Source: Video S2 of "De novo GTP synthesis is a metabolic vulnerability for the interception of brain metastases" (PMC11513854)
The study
The authors grow brain metastasis-initiating cells from patients' tumours and test candidate drugs on them in culture and in mice. One drug is mycophenolic acid (MPA), a known inhibitor of the enzyme IMPDH.

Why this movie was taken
It is one of four wound healing movies, made with two patient-derived lines (BT478, from a lung cancer brain metastasis, and BT673, from a melanoma one), each with MPA or with the vehicle DMSO. This one should be BT478 with MPA at its IC80. Two cell layers were grown in a silicone insert; removing it left a cell-free gap. Medium with 2.5% serum, drug and SYTOX green was then added. Grey is phase contrast; green is SYTOX green, a nucleic acid stain indicating cell death. Single panel, Incucyte, 10x objective; field 1.75 x 1.29 mm, scale bar 400 µm. 19 frames, clock from 0 to 4 d 4 h 56 min.

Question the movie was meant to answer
How do the cells beside the gap, and the gap itself, change over time in the presence of MPA?

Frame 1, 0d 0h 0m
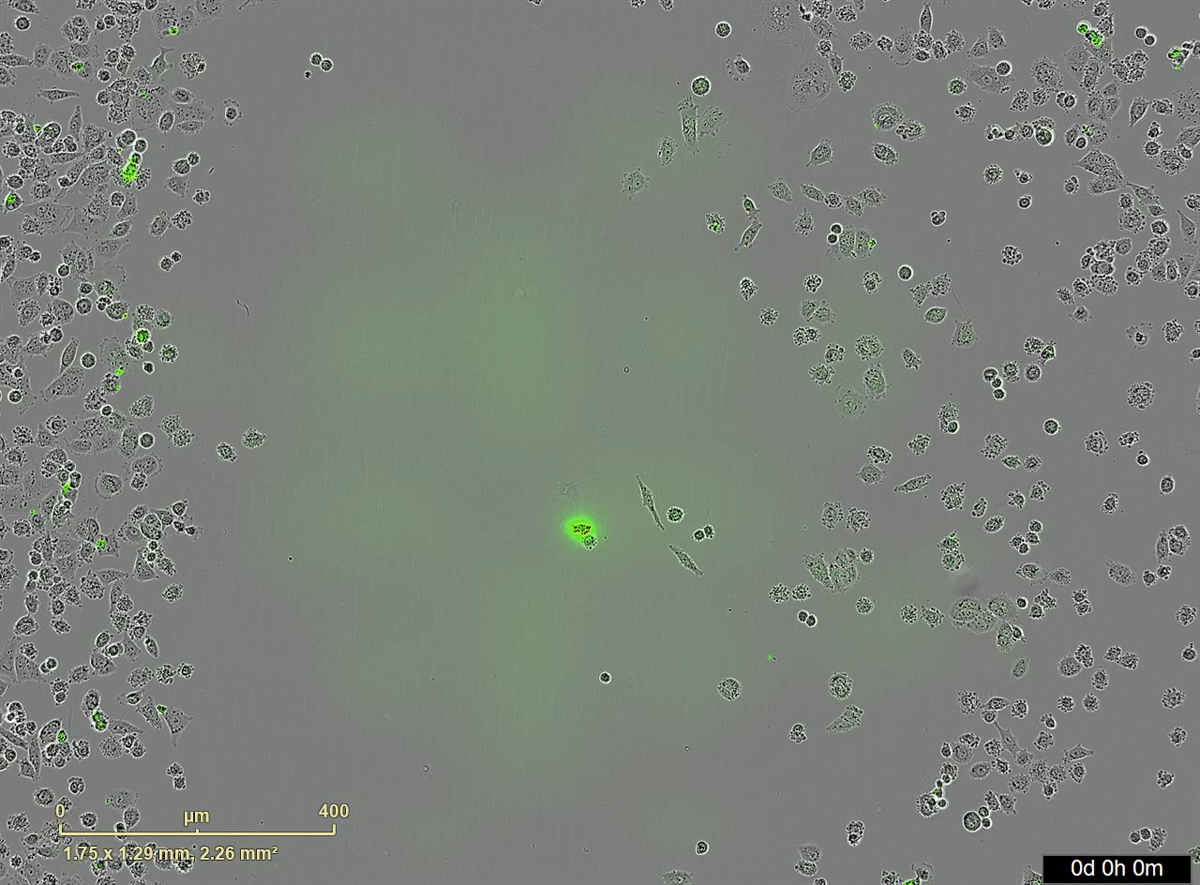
These are tumour cells, probably the lung-derived BT478 line, facing open substrate on both sides of a gap. Such cells can fill a gap by crawling, using Rac- and Cdc42-driven actin protrusion, adhesion and rear contraction, and over four days also by dividing. Both depend on guanine nucleotides: GTP loads the small GTPases that steer protrusion and supports RNA and DNA synthesis. MPA blocks IMPDH, the rate-limiting step of de novo GTP synthesis, so the experiment asks whether cells short of GTP can still invade, multiply or survive. The nucleotide pool should take hours to run down, so this frame is essentially the starting state.

The cells do not form a closed sheet. One margin is fairly dense and well defined; the other is sparse and ragged, leaving about 0.8 mm largely empty between them. Many cells are round and granular, others spindle-shaped and spread, so attachment is uneven, perhaps partly from recent plating and insert removal. With so few contacts, any closure would rely mostly on individual migration. A few spindle and round cells already lie inside the gap, probably stragglers rather than migrants. SYTOX marks only scattered cells with breached membranes, most intensely one beside those stragglers; this death predates any likely drug effect. The diffuse haze is background, not dying cells.

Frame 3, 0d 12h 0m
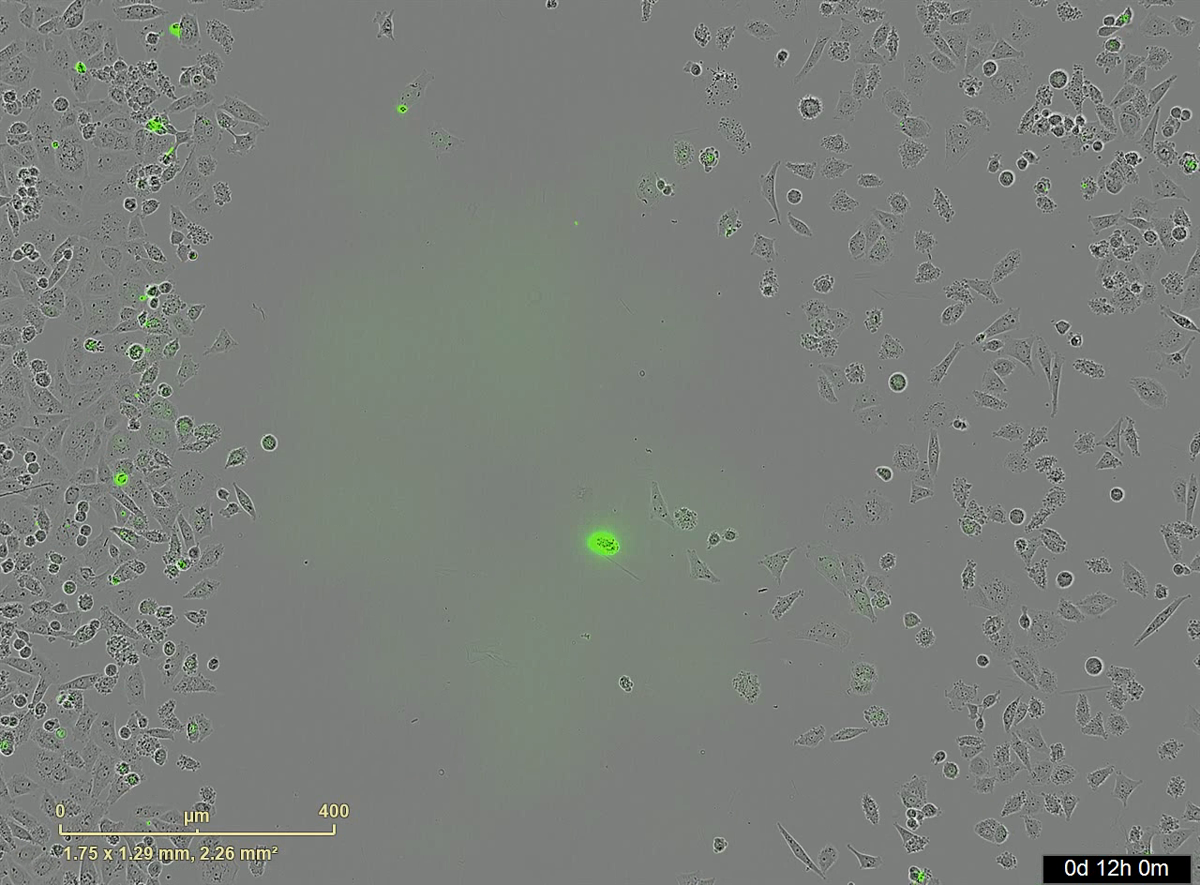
The tumour cells are mainly attaching and spreading rather than filling the gap. On both sides, many cells that were round and granular have flattened into thin polygons or spindles. This happened progressively, visible by 6 h, and supports the idea that they were still settling after plating. Spreading needs integrin adhesion and Rac-driven actin assembly, so these cells still have enough GTP for that, whether from salvage, a remaining pool or incomplete IMPDH inhibition. In other cells, MPA lowers GTP within hours, but these frames do not measure it.

Once a small shift of the whole field is allowed for, the dense margin has advanced only slightly, led by a few spread cells. The stragglers have broadened with little net travel, so the gap remains wide.

SYTOX-positive cells remain scattered, with no clear wave of death. The brightest object persists as a smooth oval, and the unstained cell once beside it is no longer distinguishable; whether it died, overlapped or detached is unclear.

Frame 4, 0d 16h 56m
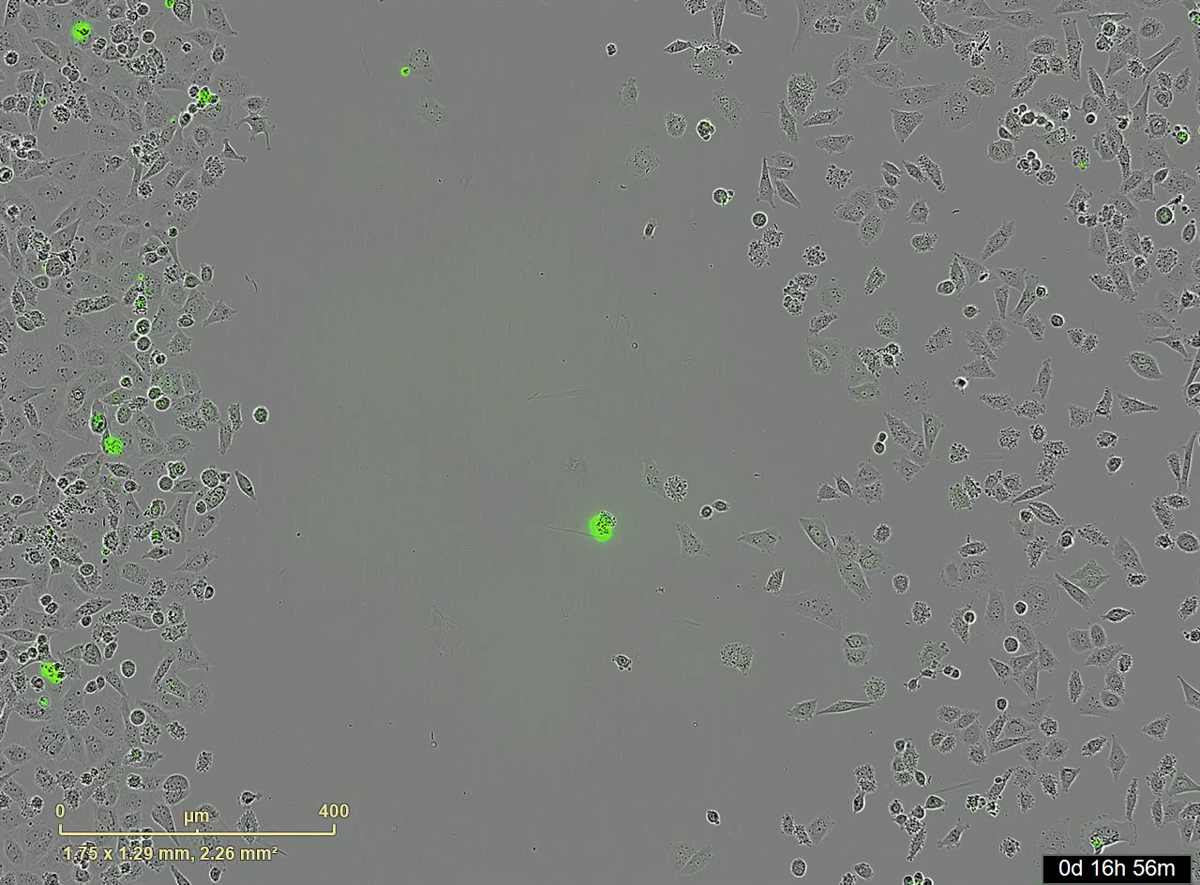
The tumour cells keep reshaping but hardly travel. Among the stragglers in the gap, two spread cells change outline as they flatten and shift their protrusions, yet keep almost the same positions relative to their round neighbours once the field shift is allowed for. They can still assemble actin and grip the substrate; these few cells do not tell us whether the rest can hold a direction. The dense margin creeps forward by only about 15 µm in 5 h, so the gap stays wide. GTP shortage could contribute, but low serum and few cell contacts could too; this movie alone cannot separate them.

The unstained granular cell beside the brightest SYTOX object was hidden, not lost: it has partly re-emerged nearly in place, its exposed part still excluding the dye. The stained body has pivoted around it with its attached fibre, so it is probably a loosely held dead cell or debris rather than a migrating one.

A few cells behind the dense margin stain more strongly, suggesting scattered individual deaths but no general loss of viability.

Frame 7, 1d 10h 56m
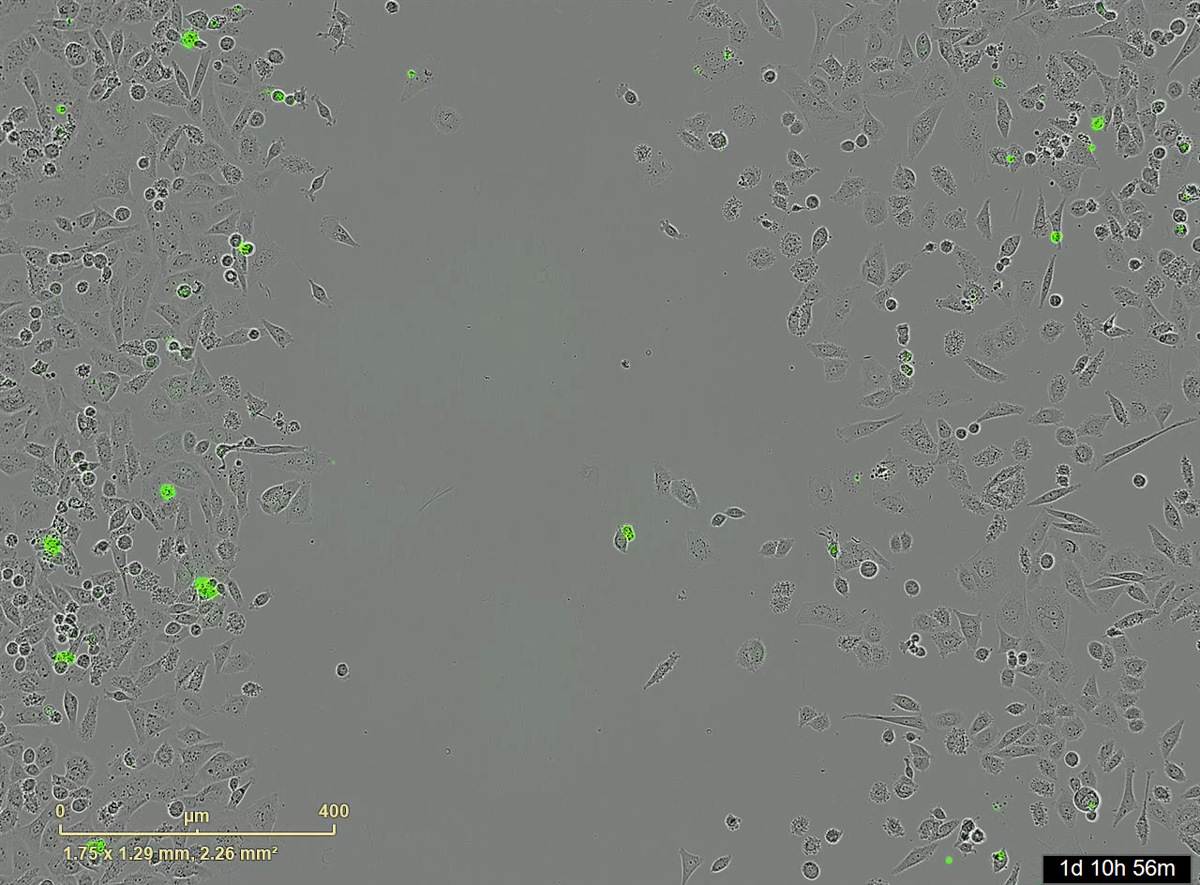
The tumour cells at the dense margin have begun to invade the gap. After allowing for the field shift, the whole edge has moved out by roughly 50 to 80 µm over 18 h, with individual leaders ahead of it; some are broad and flat, while others are spindles separated from their neighbours. These cells can coordinate protrusion, adhesion and rear release, so GTP is not limiting enough to stop crawling. The advance is slow and uneven, and the sparse margin gains only about 30 µm, partly by spreading and filling in, so most of the gap remains open.

Late spreading continues: among the stragglers, a round granular cell has flattened beside its neighbour, and another has become a spindle. On the sparse side near them, one spread cell has become two touching cells with a sharp border in the last 6 h, probably a completed division, so some cells still have enough nucleotides to divide.

SYTOX-positive cells are more numerous than at 17 h but no more than at the start, and still scattered, so death is not the main reason the gap stays open. The large stained body has shrunk in place to about a quarter of its area, consistent with a dead remnant losing its nucleic acid, and a tapered, unstained cell has emerged beneath it, probably the granular neighbour now spreading.

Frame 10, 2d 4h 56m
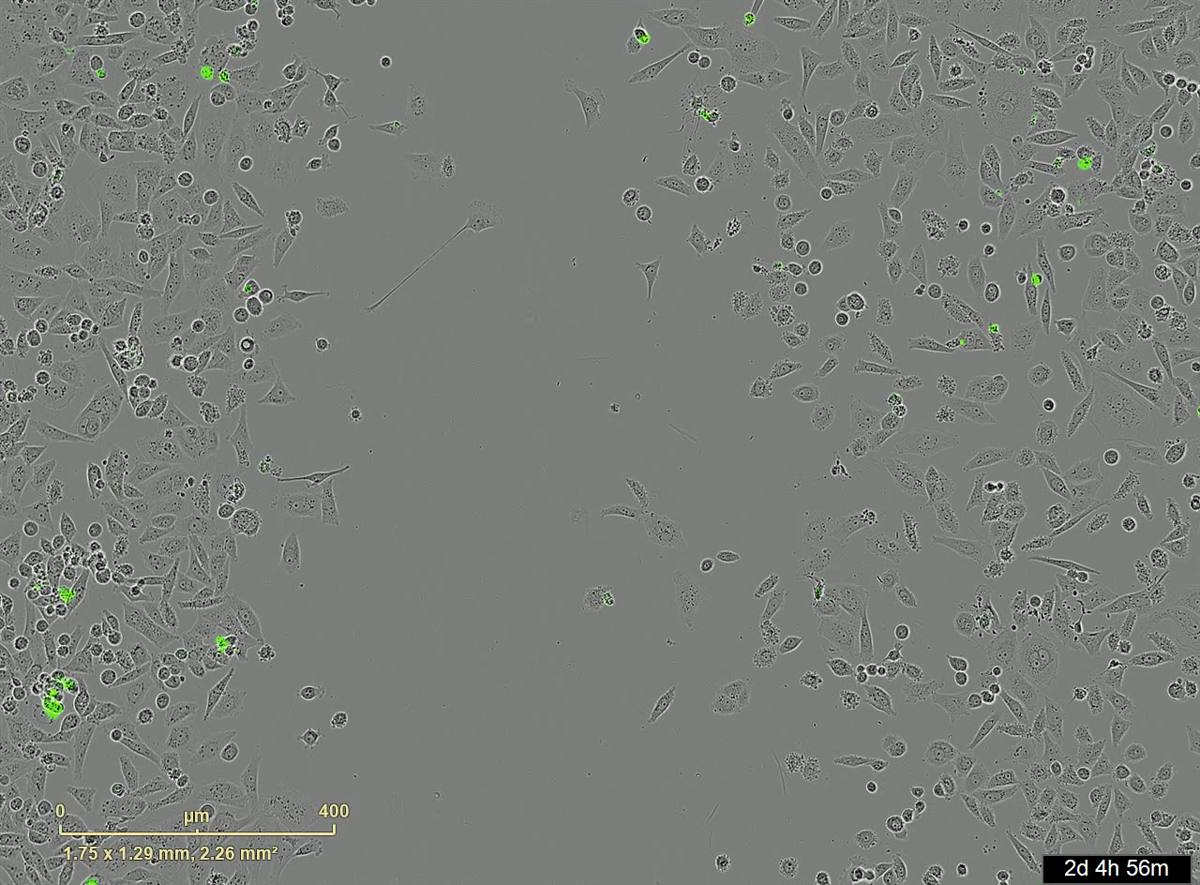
Both margins creep inward while a few tumour cells run ahead as single scouts. Over 18 h the dense edge gains about 60 µm and the sparse one about 50 µm, narrowing the gap to roughly 0.6 mm where cell cover falls below a third. The clearest scout, just ahead of the dense margin at first, travels roughly 230 µm after correcting for the field shift, faster in the later intervals. It now trails a tail almost 200 µm long, so its front keeps crawling while rear adhesions seem slow to release. The limit is thus how many cells migrate persistently, not whether they can; this movie alone cannot assign that to MPA.

Among the stragglers, division is visible and not always stable. One spindle became two cells by 1 d 17 h, and these then moved apart. At the same time another flat straggler appeared as two compact, touching cells, yet 6 h later one large flat cell lay there again. The unstained cell beside the SYTOX-positive body also showed two rounded lobes, then was a single flattened cell. Both look like cleavage that did not hold, although cells that contracted and respread, or one overlying the other, would look similar. Some cells therefore reach division, but may fail to finish it.

The stained body has almost lost its SYTOX signal while its neighbour survives. Staining elsewhere stays scattered, with round cells clustered around stained ones behind the dense margin.

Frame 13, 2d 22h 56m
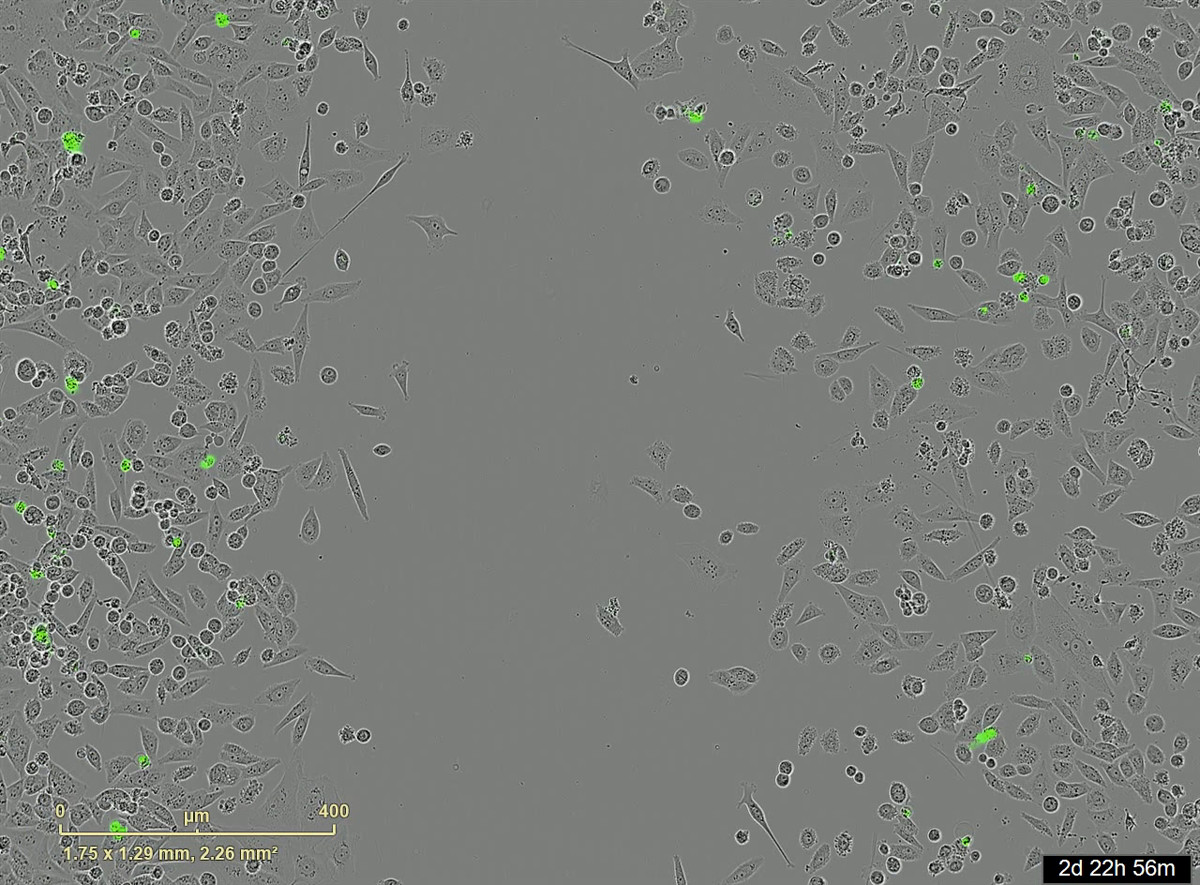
The tumour cells now largely stop gaining ground: neither margin moves more than about 20 µm in 18 h, although single cells keep exploring. The long-tailed scout released its tail within 6 h and gained almost no ground. It then put out a process about 150 µm long toward the open gap, but its body moved back instead, and a star-shaped cell roughly 90 µm nearer the dense margin is probably the same one; 6 h steps leave this uncertain. Another cell at this margin flattened from a sphere and crawled about 130 µm over 18 h, half inward and half along the gap, while a teardrop-shaped neighbour stayed put. Motility machinery therefore works, but direction is poorly held.

Division continues beside the gap. At the dense margin a smooth round cell became two flat cells with a straight shared border in 6 h, which looks like mitosis and cleavage. Among the stragglers, two compact, touching cells replaced one large flat cell in the last 6 h, probably another division. MPA has not stopped every cell cycle.

SYTOX-positive cells are modestly more numerous but scattered. On the sparse side, a beaded, branching, barely stained cell is probably fragmenting. The body beside the stragglers is now an unstained remnant; its spread neighbour has crawled about 75 µm along the gap and still carries it.

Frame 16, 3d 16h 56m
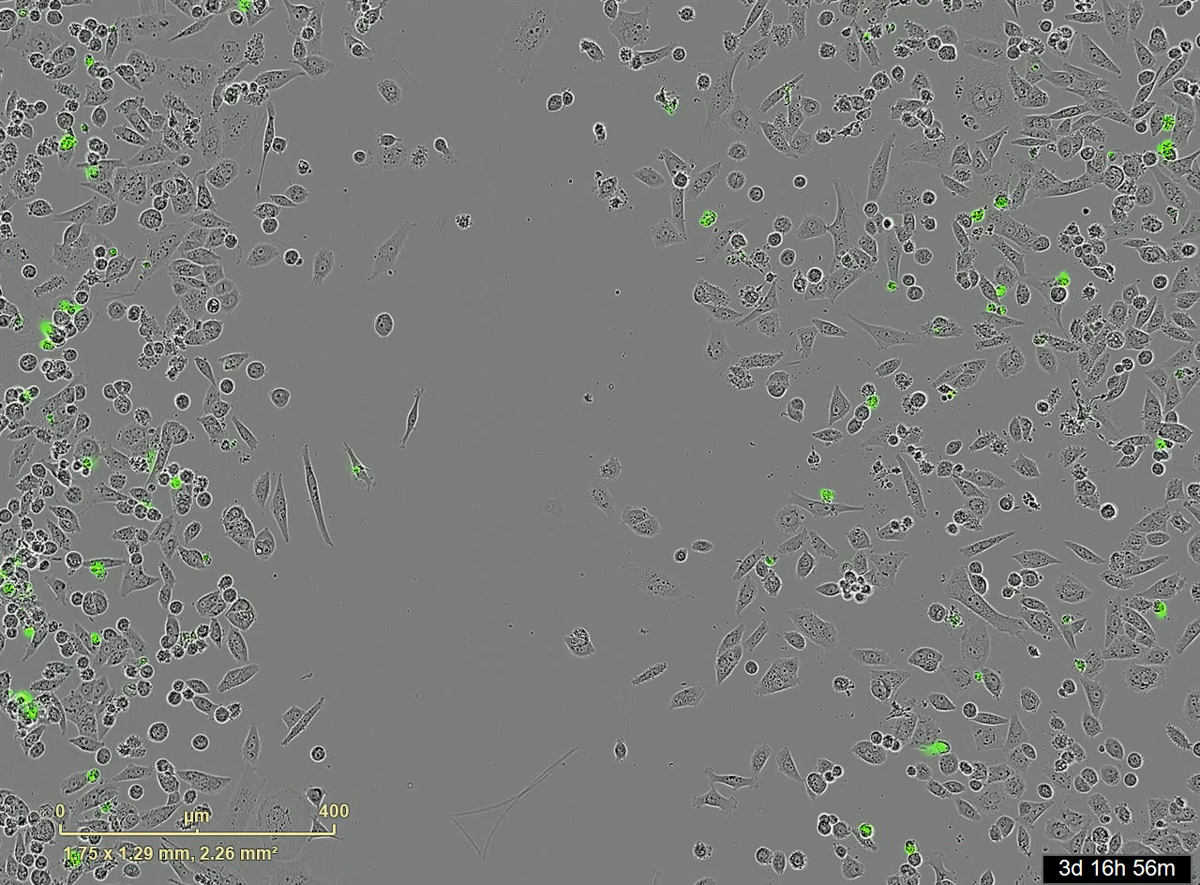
The tumour cells still send explorers into the gap, but the dense layer behind does not follow; its edge is unchanged over 18 h. One flat cell ahead of the dense margin, probably the earlier scout, crawled about 100 µm inward in 6 h, then turned along the gap with a trailing process about 200 µm long. By the next frame it is gone from that site, and a smooth round cell sits nearer the margin. It probably retracted and rounded up, though the 6 h steps leave this uncertain. Protrusion therefore still works, but directed travel is not sustained. The fine double line deep in the gap is a folded fibre without a cell body, so it is not another explorer.

In the dense layer, more cells are round and clustered, and the area they cover falls from nearly 90% to about 80%, suggesting weakened adhesion; GTP shortage may contribute.

The paired stragglers remain together, flattened along a sharp shared border, which supports recent division. The pair at the dense margin has instead separated, as daughters of a completed division would.

SYTOX-positive cells have become clearly commoner, from about 30 to 50, but are still scattered. Staining now includes a spot on a still-spread spindle in the gap, beside a pale rounded ghost: either a leaky cell or attached debris.

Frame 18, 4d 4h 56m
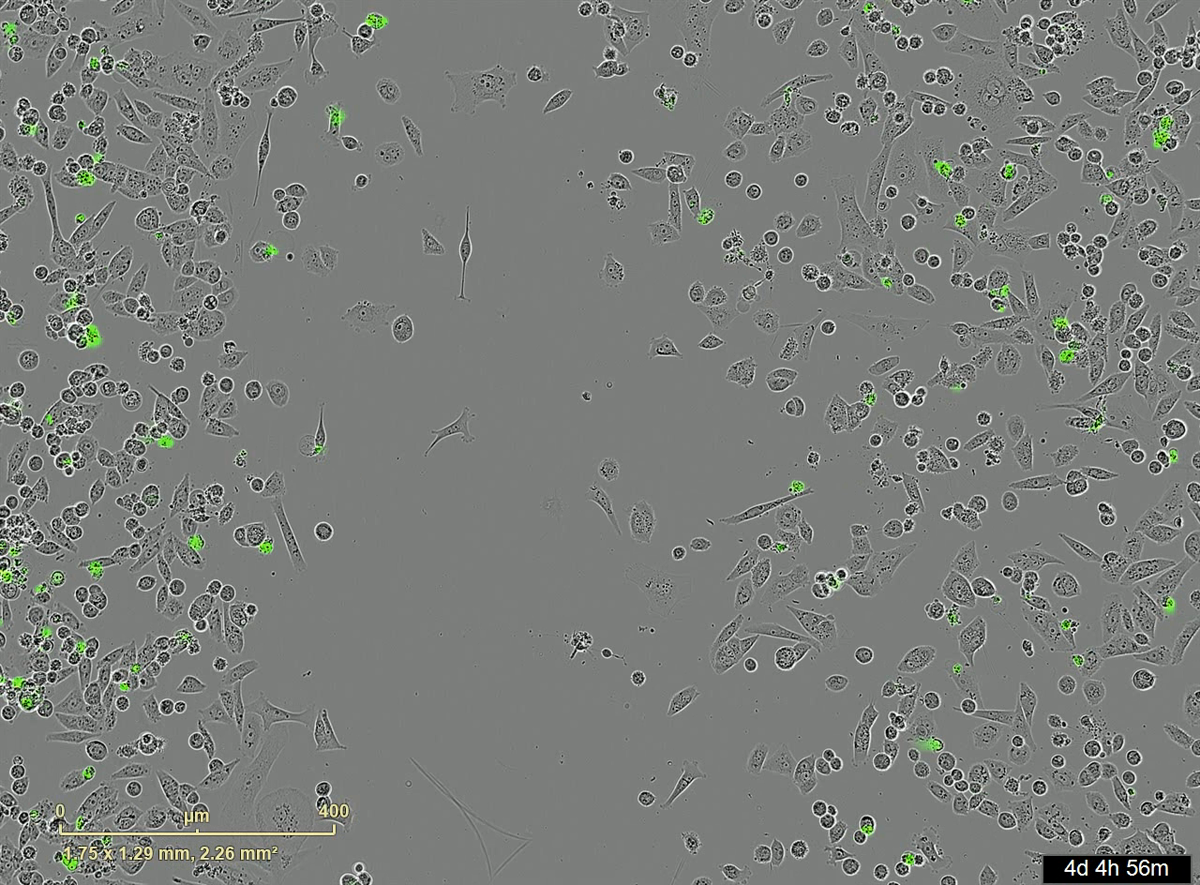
The tumour cells end the movie with the gap still largely open: a few scouts occupy it, but neither margin has advanced as a front since the last note. Protrusion continues without persistent direction. One of two long spindles at the dense margin disappeared in the last 6 h, and a round, SYTOX-negative cell now lies beside the other, probably the same cell retracting or entering mitosis.

The spindle with the SYTOX spot spread, then narrowed again, dragging a pale sphere about 30 µm across. Such active remodelling favours an attached, swollen dead cell over a leaky membrane of its own.

Division still occurs but may not always finish. Near the dense margin a flat cell became a pair with a sharp border that persists. In the gap a dumbbell of two small round lobes, like a late mitotic cell, was followed 6 h later by a single spread cell close by. The paired stragglers now share one oval outline with no clear border. Cytokinesis may have failed in both, leaving binucleate cells, though a departed sister or a hidden border would look the same.

The cell that had carried the faded dead remnant has itself become ragged and compact, probably dying before its membrane admits SYTOX. SYTOX-positive cells rise further, to about 70, still scattered. In the companion movie, probably the same line in DMSO, the gap is closed by this time despite abundant SYTOX staining, so death alone does not explain the open gap here; that culture started denser, so MPA's share stays uncertain.

